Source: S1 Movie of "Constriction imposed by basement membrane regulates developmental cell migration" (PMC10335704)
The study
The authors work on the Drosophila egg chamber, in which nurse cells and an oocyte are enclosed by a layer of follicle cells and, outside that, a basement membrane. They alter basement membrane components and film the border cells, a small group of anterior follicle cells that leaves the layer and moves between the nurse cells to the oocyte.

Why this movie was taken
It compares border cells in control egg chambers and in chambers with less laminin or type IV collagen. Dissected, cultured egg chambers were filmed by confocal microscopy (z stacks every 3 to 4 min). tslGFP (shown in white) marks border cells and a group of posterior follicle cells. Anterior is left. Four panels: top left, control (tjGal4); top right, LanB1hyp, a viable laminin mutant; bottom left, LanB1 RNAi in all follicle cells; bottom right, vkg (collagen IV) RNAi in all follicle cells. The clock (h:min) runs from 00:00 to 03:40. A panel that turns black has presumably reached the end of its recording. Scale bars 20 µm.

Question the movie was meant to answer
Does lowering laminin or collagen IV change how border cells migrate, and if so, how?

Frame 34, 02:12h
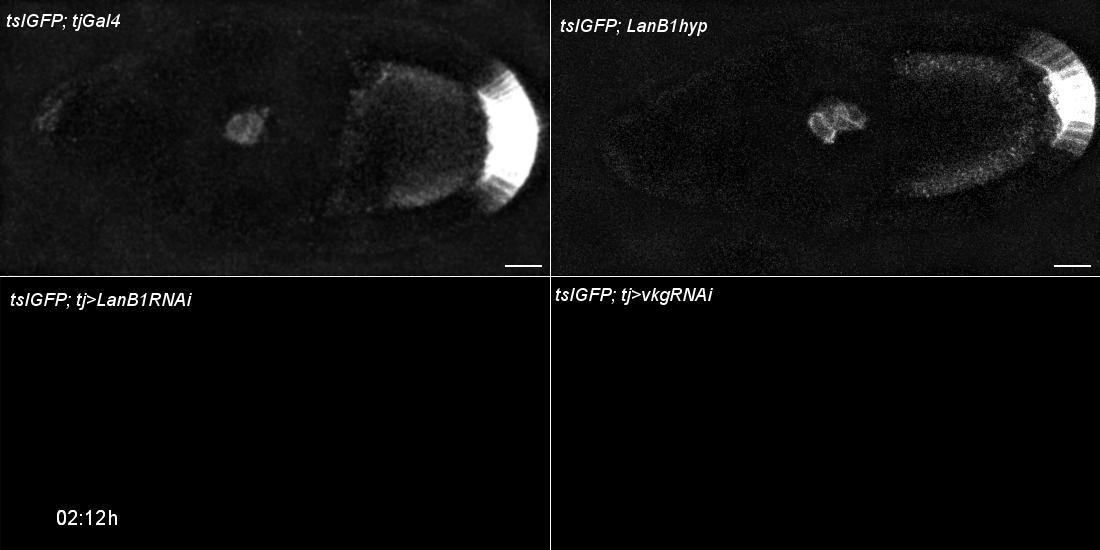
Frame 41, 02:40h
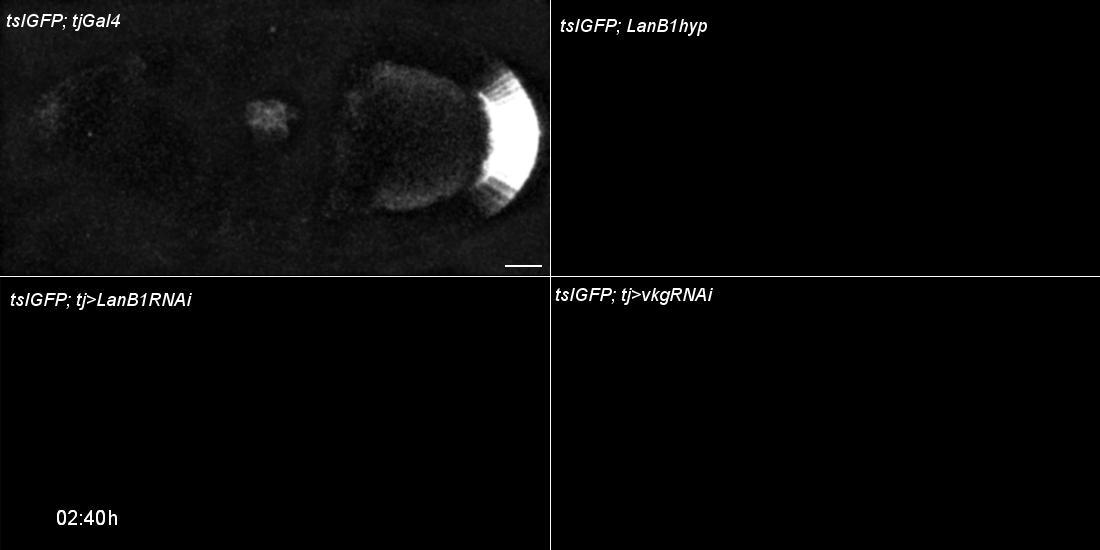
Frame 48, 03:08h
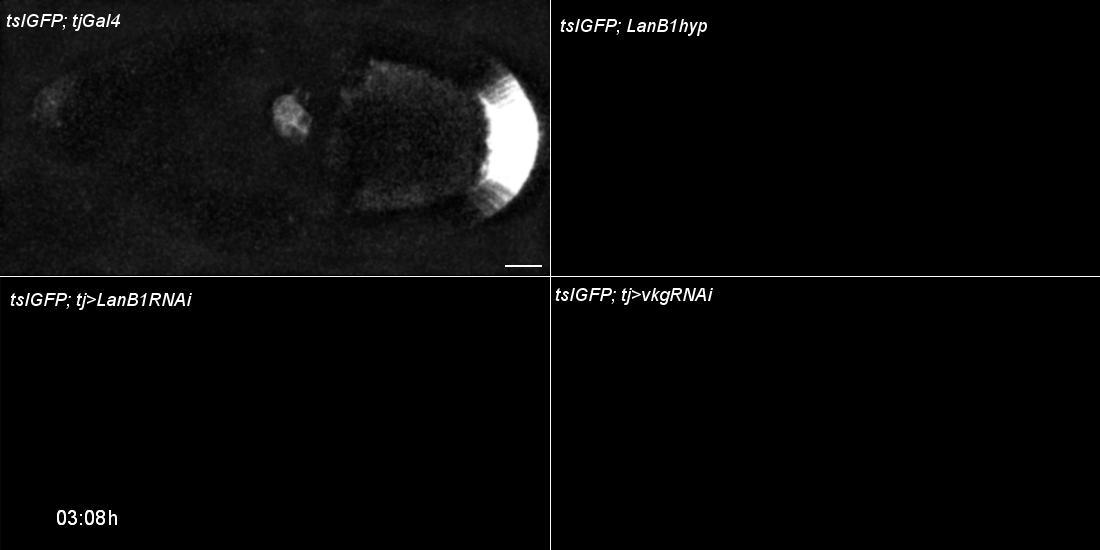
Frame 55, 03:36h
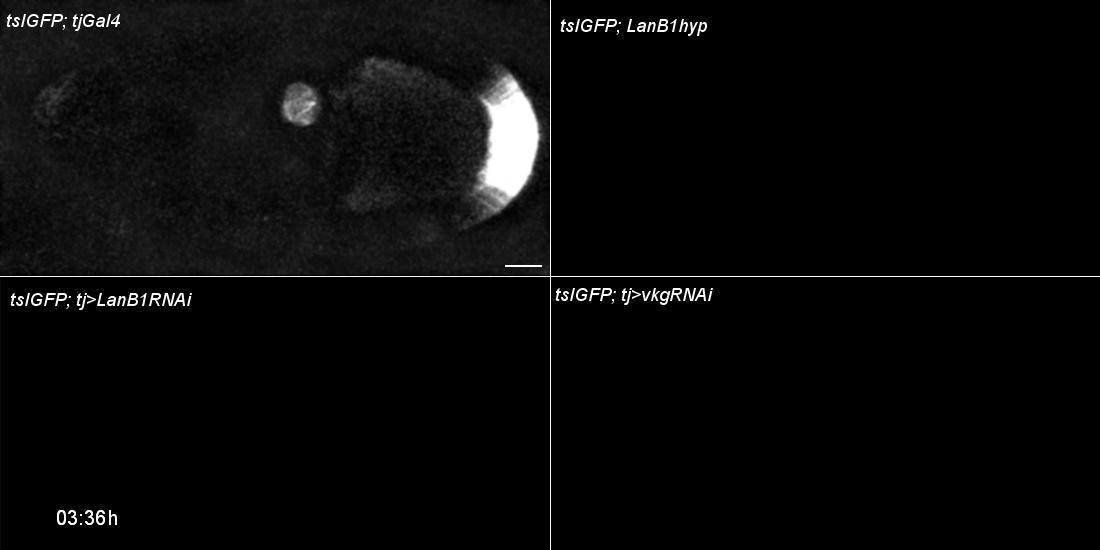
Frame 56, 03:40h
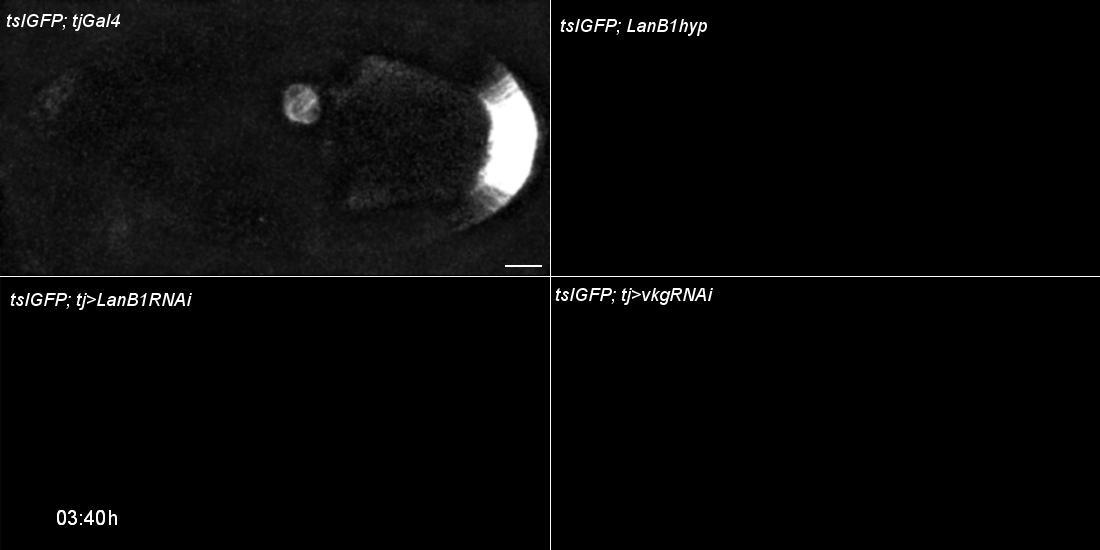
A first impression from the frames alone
The late control 'stall' could be docking at an oocyte membrane lying ahead of the granule-rich ooplasm. Seen: in several late frames faint signal lies slightly anterior to the brighter granular part of the oocyte, between it and the cluster. The cluster then becomes smooth and round without forward gain, as LanB1 RNAi did after contact, and slides sideways. Established: border cells shift dorsally along the oocyte after arriving. Inference: the 6-8 µm gap was measured to the visible granular edge. If the true membrane, or incoming centripetal cells, lie ahead of it, the cluster may be docked and shifting along the border. This would replace the proposed failure of protrusion or decline in culture, though arrival would still be later than in LanB1 RNAi.

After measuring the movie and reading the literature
Control cluster probably reached the oocyte, not stalled
In one control egg chamber the migrating cell cluster stops close to the faint front edge of the oocyte and then shifts slightly sideways, so its late "stall" is more likely ordinary arrival, or near-arrival, than a failure to move, although contact itself cannot be tested in this movie.

Border cells travel between nurse cells and finish at the front face of the oocyte. The question is whether the control cluster, which stops advancing late in the film, failed just short of that face or had arrived. Contact could not be tested: there is no membrane label and no single z planes.

The faint signal ahead of the granular ooplasm is real. It is present in 16 of 16 late frames, about 13 grey levels above the ooplasm behind it, while the same test among the nurse cells never exceeds 4. It is not new either. A kymograph shows one unbroken line from the first frame, when it is plainly the edge of the granular oocyte, to the last. At about frame 27 the ooplasm behind darkens and the edge remains as a thin rim. The first reader was right that the granules understate the oocyte's reach. Centripetal cells are not needed: the line spans the oocyte face from the start.

The cluster advances at 0.41 µm/min until frame 50, then at 0.04, stopping when its tip is level along x with the rim. It rounds up and moves up to 6 µm sideways; part may be movement of the oocyte itself. The authors draw the oocyte membrane at the cluster's tip in Fig 1D' and state that controls reach the oocyte.

Several measurements go the other way. The rim was measured below the cluster; at the cluster's own rows 4-8 µm remain. A comparison with the LanB1 RNAi cluster at contact proved useless, since it gives the same value when the control is clearly distant. The sideways drift had begun before the halt. Of two control clusters seen to halt, the one in S3 stopped and shifted sideways while 10-17 µm from the visible border. Halting and sliding therefore do not prove docking, and dorsal could not be identified.

The best reading for this one chamber is ordinary arrival (about 0.6), with a pause or early turn just short of contact as a serious rival (about 0.32) and decline in culture unlikely (about 0.06). Both leading readings are known behaviour: a dorsal turn at or just before the oocyte is published. The paper scored speed along X only, so a sideways phase would not have been counted. The finding corrects how one panel is read; it is not new biology.

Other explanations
(1) Pause or early turn just short of contact: about 0.32. For: residual 4-8 µm; S3 control halts, border advances from 17 to 10 µm, cluster shifts about 5 µm sideways; published wild type 'nearly reach the oocyte boundary and then turn'. Against: Fig 1D' line. (2) Decline in culture or loss of protrusion: about 0.06. For: longest recording, smooth cluster, oocyte border also slows from 0.156 to 0.039 µm/min in frames 50-56. Against: protrusions up to frame 50, halt at the border, continued sideways motion. (3) Band is centripetal follicle cells: about 0.02. Against: it is the oocyte edge from frame 1 and spans mid-oocyte. (4) Processing halo: dark halos flank bright objects and may widen the apparent gap, but do not make a moving bright band.

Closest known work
PMC13128136 (opened), nearest: close to the anterior oocyte face the cluster makes a 10-15 µm dorsal turn toward the germinal vesicle, driven by Gurken/EGFR; its S1 Movie shows wild type nearly reaching the boundary and then turning. Same: forward halt, then motion along the oocyte face. Differs: here 6 µm or less, dorsal not identified. Nothing biological is left as new; what remains is a corrected reading of one movie panel. PMC5382290 (opened): migration takes about 3-4 h. PMC10112906 (opened): border cells reach the anterior oocyte in stage 9; centripetal migration is a later migration. PMC10693066 (abstract only): cells stop at the oocyte. PMC10335704 (source, opened).

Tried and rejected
Centripetal origin of the band. Chamber drift as full cause of the slide: cap does not move up, but oocyte edges do by 2-6 px, so part of it may be. Repeated frames: none. LanB1 RNAi contact gap as positive control: dropped, because it also gives 7-9 µm when the control is clearly distant. Finding the oocyte nucleus: dark areas at both front corners, 16.6 and 17.8, so dorsal cannot be assigned. First pass on S3 control followed wrong objects; redone in a restricted window.

